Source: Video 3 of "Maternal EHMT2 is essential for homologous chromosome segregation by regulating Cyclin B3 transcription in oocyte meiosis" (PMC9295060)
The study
The authors delete the gene Ehmt2 in mouse oocytes from the primordial follicle stage, using Gdf9-Cre, and study the first meiotic division in these oocytes and in controls.

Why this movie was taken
It is the control half of a pair, the other being an Ehmt2-deleted oocyte. Fully grown germinal vesicle (GV) stage oocytes were injected with securin-mCherry mRNA and followed by live confocal imaging for about 15 h. Red is Securin-mCherry; Securin is a substrate of the APC/C, so red brightness reports how much of the tagged protein is present. The red appears to be overlaid on a transmitted-light image. There is one panel, a square with a black border. The printed clock runs from 0:00:00 to 14:49:59 (read as h:min:s); about 179 distinct images suggest roughly 5 min between them. No scale bar is visible in the first and last frames.

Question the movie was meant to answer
In a control oocyte, how does the Securin-mCherry signal behave over time during maturation, and what does the cell do meanwhile?

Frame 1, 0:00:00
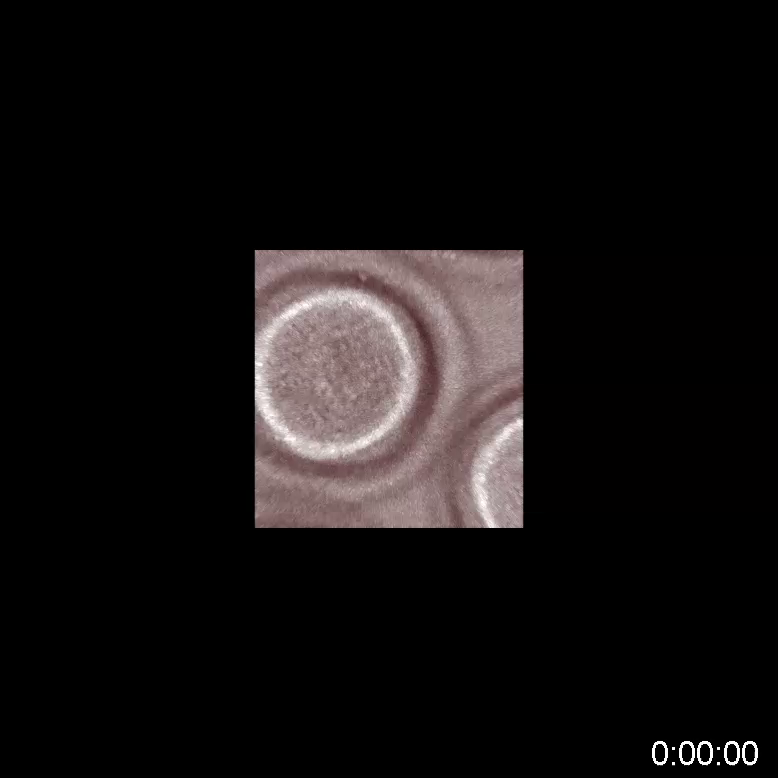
The cell is a fully grown mouse oocyte, held in prophase of meiosis I until it was released to mature; a second oocyte lies partly in view beside it. Inside its zona pellucida, the oocyte stores the mRNAs, proteins and organelles needed to divide without new transcription. Normally, Cdk1–cyclin B activity rises, the germinal vesicle breaks down, and a spindle assembles over several hours and moves to the cortex. Securin meanwhile holds separase inactive, protecting the cohesin that links homologous chromosomes. APC/C marks securin and cyclin B for destruction, partly in late prometaphase and fully once the kinetochores are attached and the spindle checkpoint is satisfied, so homologues separate and one set leaves in a small polar body. The injected mRNA makes Securin-mCherry, whose level reflects synthesis minus APC/C-driven destruction, so this control shows when and how fully the APC/C acts.

At this point the oocyte has not divided: it is a single smooth sphere with evenly granular cytoplasm and no polar body. Securin-mCherry is barely distinguishable, since a similar faint tint covers the cell-free medium, so little reporter has probably been translated yet. No germinal vesicle or nucleolus is visible. In the Ehmt2-deleted oocyte filmed for the same study, the nuclear region shows through even this far out of focus, so breakdown has probably already happened here, although a nucleus lying well outside the plane cannot be excluded.

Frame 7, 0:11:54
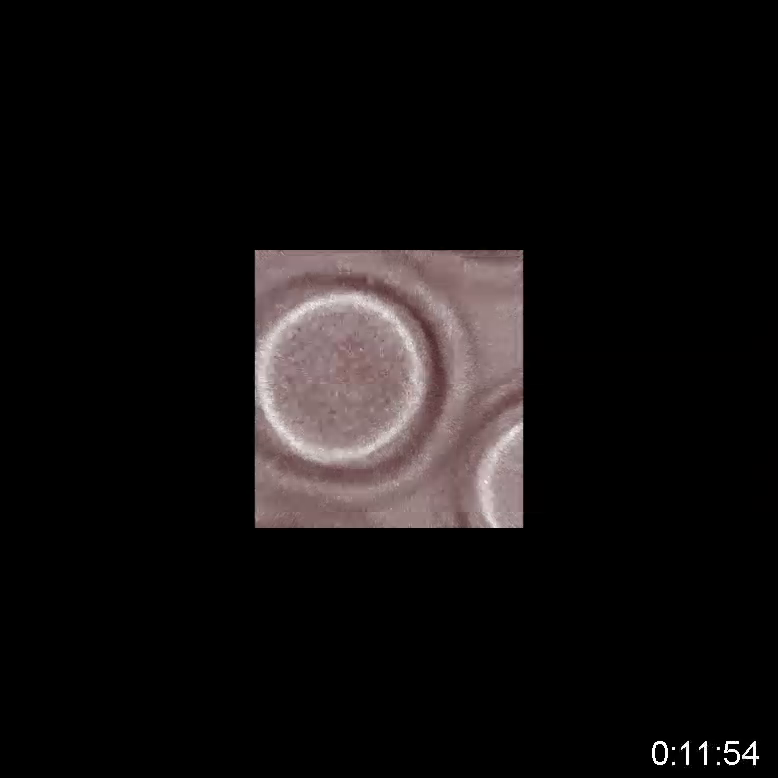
The oocyte has not visibly progressed through meiosis in these 12 minutes: it remains a single smooth sphere with no polar body or cortical bulge, as expected so far ahead of anaphase I. Both oocytes shift together, so this is a movement of the whole field and not cell motility.

Securin-mCherry shows no convincing rise across the cytoplasm. A slightly stronger, diffuse tint lies near the oocyte's middle in the current frame, and could be the first reporter accumulating in or around the germinal vesicle. However, it appears in a single step with blocky edges as the image is compressed differently, so I would not count it as localisation unless it persists and grows. Ribosomes are probably translating the injected mRNA, but too little tagged protein has built up for the signal to reveal the balance between synthesis and APC/C-driven destruction.

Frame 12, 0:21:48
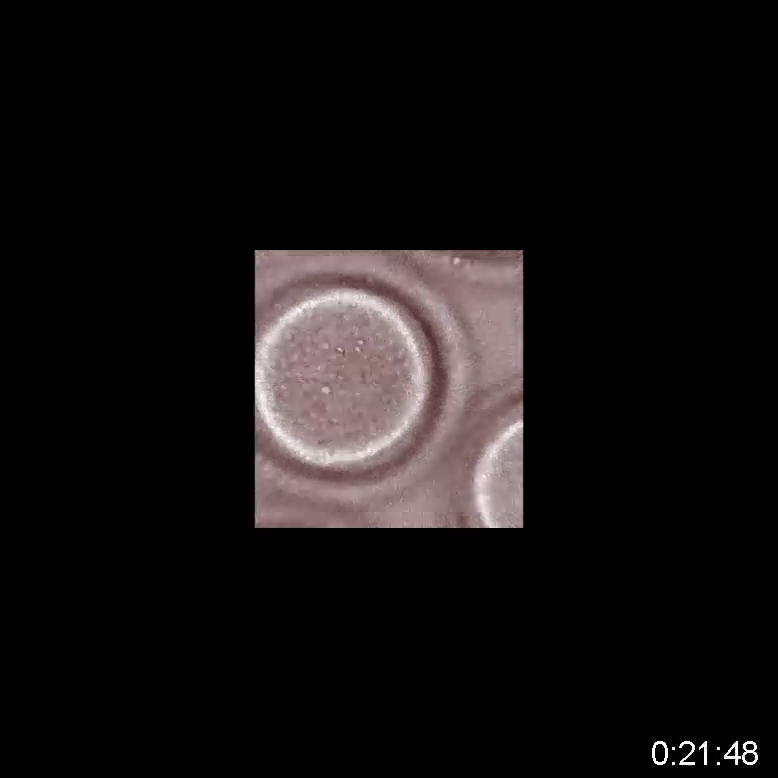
The oocyte is still before anaphase I: it keeps a smooth, round cortex with no bulge, furrow or polar body. Separate granules now stand out in its cytoplasm, probably vesicles or other organelle clusters. They appear in one step, together with new detail outside the cell, so a refreshed image or slight focus change explains them better than sudden organelle clustering. Even with this extra detail, no germinal vesicle outline or nucleolus is clear, which could mean breakdown or simply a plane that misses the nucleus.

The central tint noted earlier has not grown into a bounded nuclear signal, which weakens the idea that Securin-mCherry was collecting in the germinal vesicle. Faint, patchy tint is now a little more noticeable across the cytoplasm, and could be early reporter translated from the injected mRNA. It arrives with the same image change, however, and the medium is similarly tinted, so accumulation is not yet established and APC/C activity cannot be read from it.

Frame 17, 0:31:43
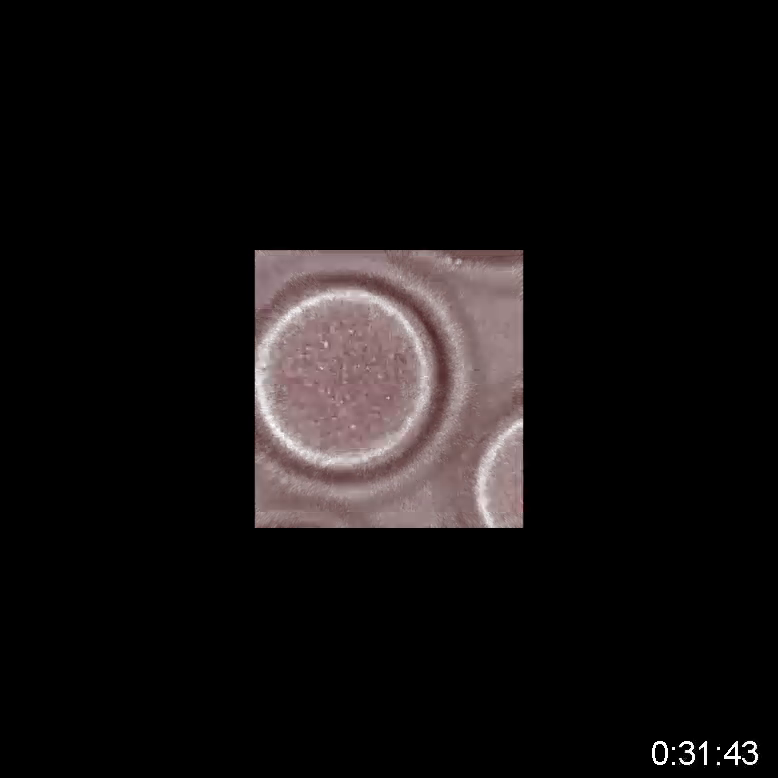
The oocyte is probably now translating enough injected mRNA for Securin-mCherry to begin showing. The tint fills most of the cytoplasm and, for the first time, looks somewhat stronger than in the nearby medium. It is diffuse, with no bounded nuclear area, as expected for a soluble protein made throughout the cytoplasm. A rise would mean synthesis is outpacing destruction, perhaps because APC/C activity is low. The difference is small and arrives with another blocky image refresh, so later frames must confirm it.

The oocyte still has a smooth, round cortex and no polar body, so it has not divided. The prominent granules of the previous frame are replaced by a different scatter, which could reflect organelles moving through the cytoplasm or a slight focus shift; their paths cannot be followed. Germinal vesicle breakdown still cannot be timed.

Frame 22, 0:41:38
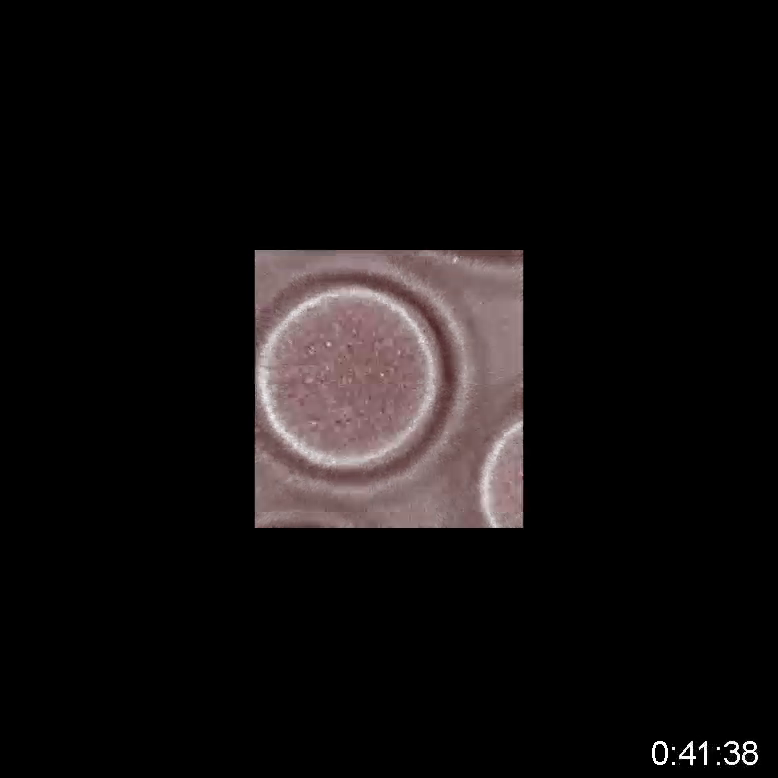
The oocyte is probably continuing to accumulate Securin-mCherry. The tint is now slightly deeper across the cytoplasm and stands out more from the medium, supporting the tentative rise noted earlier. If real, translation of the injected mRNA is outpacing destruction, as expected when APC/C-Cdc20 activity is low well before anaphase I. The increase is still small and arrives in a single step, so its rate cannot be judged.

A patch near the oocyte's middle looks less tinted than the surrounding cytoplasm. It could mark a nuclear or early spindle region containing less reporter, but its edges are straight and blocky, so compression is the likelier explanation. It also gives no support to the earlier idea of central Securin enrichment.

The cytoplasmic granules are again arranged differently, without traceable paths. The cortex remains round, with no bulge or polar body, so the oocyte has not divided, and germinal vesicle breakdown remains untimed.

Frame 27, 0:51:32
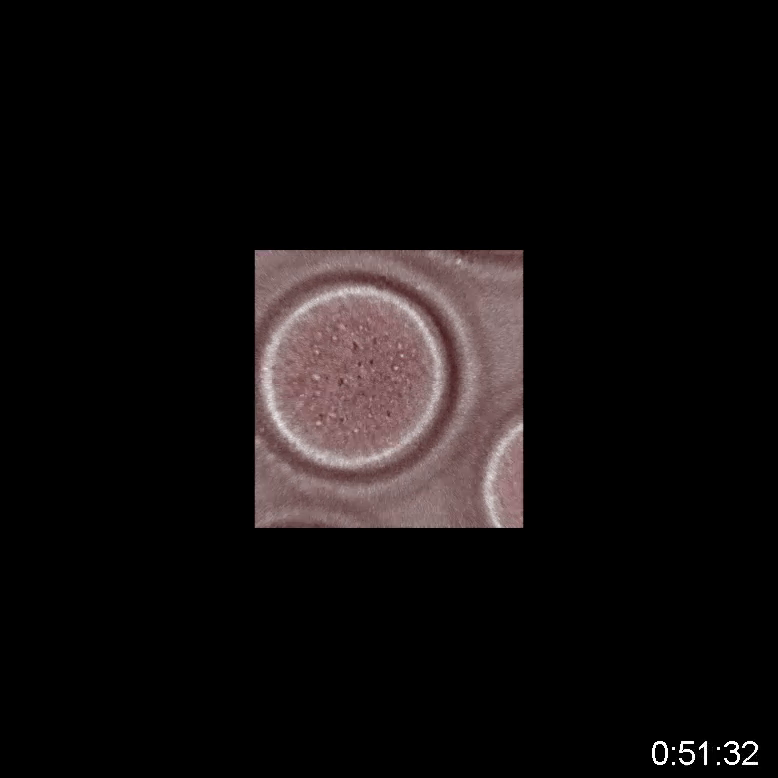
The oocyte is probably still building up Securin-mCherry, still well before anaphase I. The cytoplasm is more strongly tinted than ten minutes ago, which fits translation outpacing APC/C-driven destruction. The medium has deepened too, but only about a quarter as much, so most of the gain belongs to the cell; part of it may come from the focal plane moving into a thicker section of cytoplasm. The less-tinted central patch has gone, so it was not a nuclear or spindle region excluding the reporter. The signal is now broadly cytoplasmic, with no bounded nuclear enrichment.

The granules, probably vesicles or other organelles, keep much the same arrangement for most of the interval and then appear in a new pattern with the latest image, when both oocytes also shift slightly. A change of focal plane could explain this as well as cytoplasmic movement, so it is not evidence of organelle reorganisation. The cortex stays round without a bulge or polar body, and germinal vesicle breakdown still cannot be timed.

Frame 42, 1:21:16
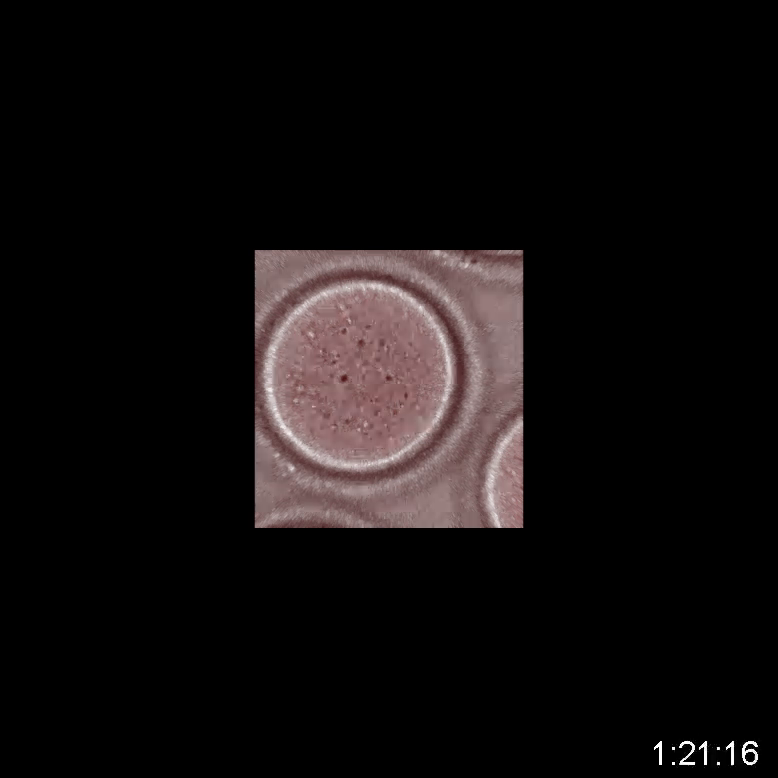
The oocyte is still accumulating Securin-mCherry, and the case for real accumulation is now stronger. Its cytoplasm is more deeply tinted than half an hour ago and stands out more clearly from the medium, and the part of the neighbouring oocyte in view is tinted too. Translation of the injected mRNA is probably outpacing destruction, as expected with low APC/C-Cdc20 activity this long before anaphase I. The gain is modest and most obvious in one step at about 1:11, when the image also sharpens, so it gives no reliable synthesis rate.

The reporter remains diffuse, with no nuclear or spindle-shaped region. One dark granule near the oocyte's middle, probably a vesicle or organelle cluster, stays in nearly the same place while others come and go, which argues against strong cytoplasmic streaming; a focal shift could explain the changing granules and the slightly wider cell outline. The cortex has no bulge or polar body, and germinal vesicle breakdown remains untimed.

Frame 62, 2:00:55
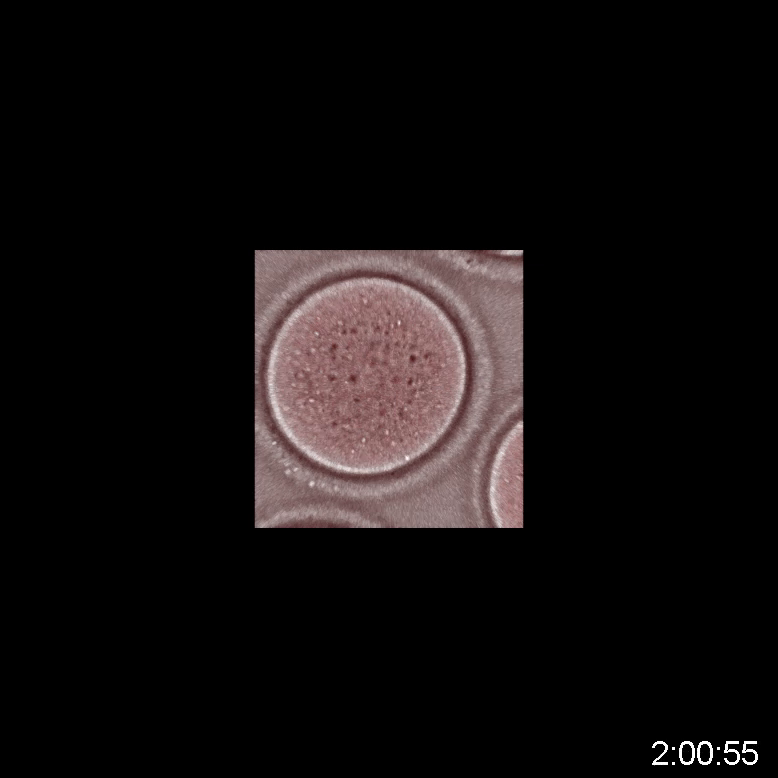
The oocyte is still accumulating Securin-mCherry at a good pace. The cytoplasm's tint above that of the medium is about a quarter greater than 40 minutes ago, with the neighbouring oocyte rising alongside. There is no fall, so nothing suggests that APC/C has begun net destruction of securin; translation still outpaces turnover. The rise continues through equally sharp images at 1:35 and 2:01, although focus moving toward the equator may add to it.

The reporter stays diffuse, and no germinal vesicle or nucleolus has come into view among the granules while the focal plane has moved through much of the cell. That strengthens the case that breakdown happened before or near the start of filming, so this oocyte is probably in prometaphase, but no spindle is shown here.

The dark granule near the middle keeps almost the same place within the cell, arguing against strong streaming. The slightly wider outline and thinner edge probably reflect focal drift toward the equator rather than swelling. The cortex has no bulge or polar body.

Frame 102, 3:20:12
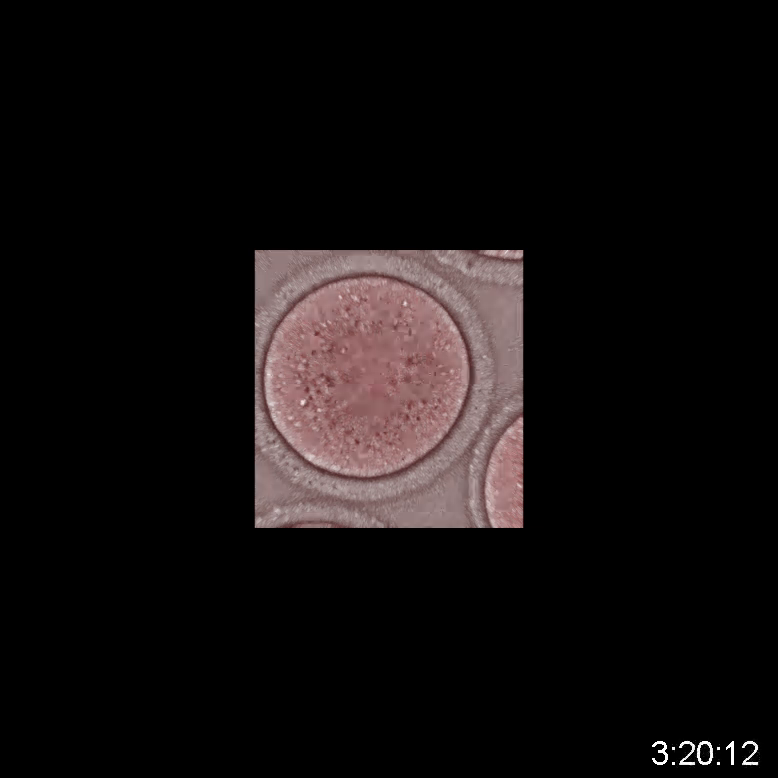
The oocyte is still building up Securin-mCherry, so translation continues to outpace destruction. Its tint above the medium is more than a third greater than at 2:01, the neighbouring oocyte follows the same trend, and there is no sustained fall that would mark net securin destruction.

The coarse granules now form a loose ring around a finer-textured, granule-poor centre, and the centre is slightly richer in reporter than its surroundings. In other mouse oocytes, mitochondria gather around the assembling spindle over 2–3 hours after germinal vesicle breakdown (PMC6959240), so this is probably the spindle region. Soluble Securin would look enriched there simply because large organelles are excluded and more of the volume is open to it. Compression exaggerates the smoothness of the patch, but the difference is present in the sharp images at 2:47 and 3:10 as well. No germinal vesicle outline or nucleolus appears. The thinner edge and wider outline suggest that focus has drifted toward the equator, which could also bring this region into view and explain why the earlier central granule can no longer be followed.

The cortex remains round, with no bulge or polar body.

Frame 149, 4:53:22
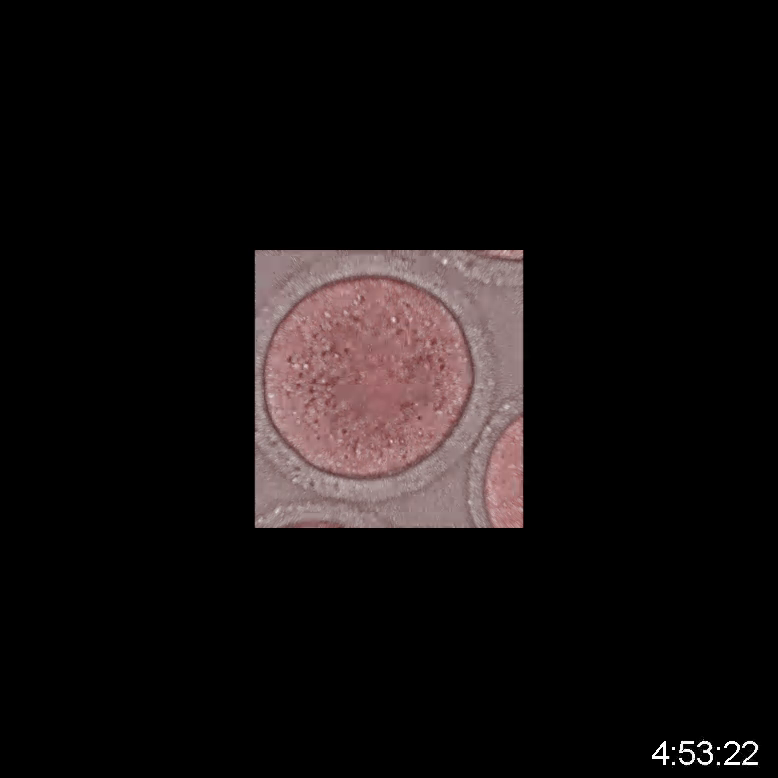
The oocyte is still accumulating Securin-mCherry, more slowly, and remains before anaphase I. Its tint above the medium is about a fifth greater than at 3:20 and the neighbour's rises too, with no sustained fall. Synthesis therefore probably still outpaces destruction, with little sign of APC/C activation.

The central region is holding up as a probable spindle region. Fine texture fills it whenever the image sharpens, including at about 3:34 and 4:22, so the blank look comes from compression, but coarse granules stay fewer there and crowd its flanks in those same sharp images. The reporter is about a tenth stronger inside it, in an area longer than it is wide. Organelles gathering around a spindle and being kept out of it after germinal vesicle breakdown would produce this; no spindle fibres or chromosomes are labelled.

The outline becomes slightly less circular, flattening gently in places from about 4:21. Cortical tension may be falling, as known in maturing mouse oocytes (PMC7125192), but a small focus or orientation change could look the same. There is no bulge, furrow or polar body.

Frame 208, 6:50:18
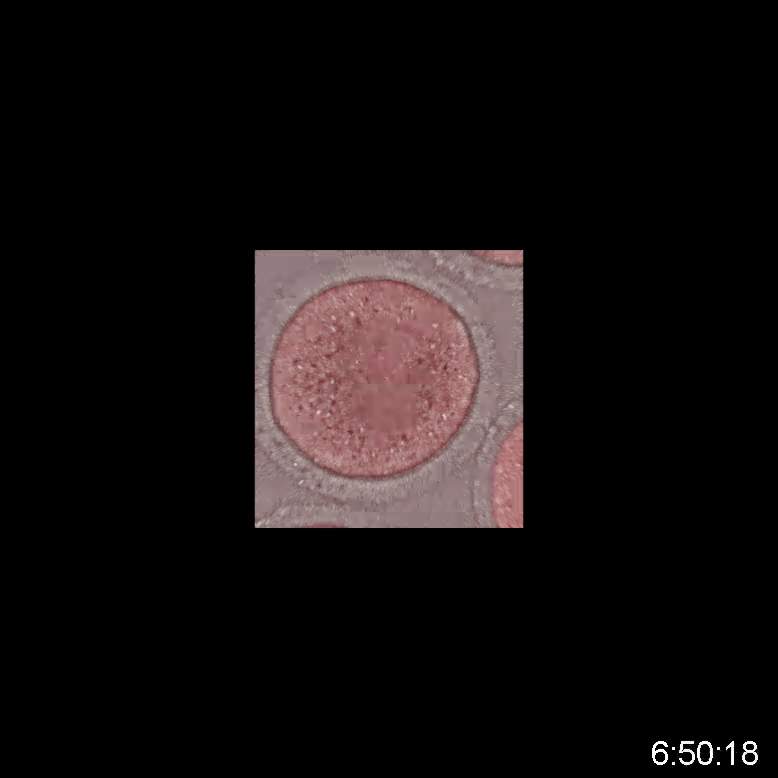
The oocyte is still holding off anaphase I while Securin-mCherry keeps rising slowly. Its tint above the medium is about a tenth greater than at 4:53 and the neighbour remains strongly tinted, with no sustained fall, so synthesis probably still exceeds APC/C-driven destruction. Securin should therefore still be restraining separase, as expected while homologues are aligning or the spindle checkpoint remains active.

The probable spindle region is now clearer. In the sharp images from 5:09 to 6:44 coarse granules flank a fine-textured centre, and the reporter is about a tenth stronger in an elongated patch there, roughly two-fifths of the cell's diameter long and a quarter wide, which is the size expected of a meiosis I spindle. The enrichment is not just darkness in the transmitted image, which is equal inside and outside the patch. The straight edges seen at 6:50 are compression. The patch stays near the cell's centre, so there is no sign yet of migration toward the cortex; no chromosomes are labelled.

The outline has gentle flat stretches, clearer by 6:30, which fits a softening cortex but could also reflect focus or orientation. There is no bulge, furrow or polar body.

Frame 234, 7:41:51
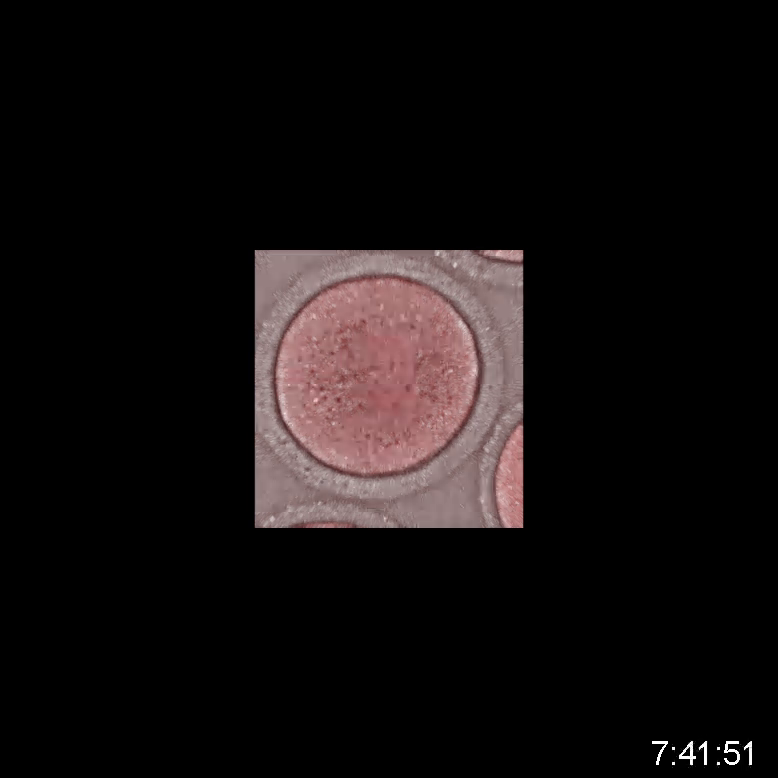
The oocyte is still holding before anaphase I, with Securin-mCherry at or near a plateau. The cytoplasm deepens slightly in one step at 7:32, but focus changes then too and the neighbour alongside does not rise, so synthesis and destruction may now be nearly balanced. APC/C has not visibly begun net securin destruction, so separase should remain restrained.

The elongated central patch remains slightly richer in reporter than its surroundings, including in the sharper images at 7:10 and 7:32, and coarse granules still flank it. A spindle that excludes large organelles would leave soluble Securin more of the available volume, making it look enriched without binding the spindle. The patch is still close to the cell's centre. No chromosomes are visible, so the spindle remains an inference.

From about 7:32 the cell edge and zona become more sharply contrasted, as do the neighbours', which points to a focus change rather than cortical remodelling. There is no bulge, furrow or polar body.

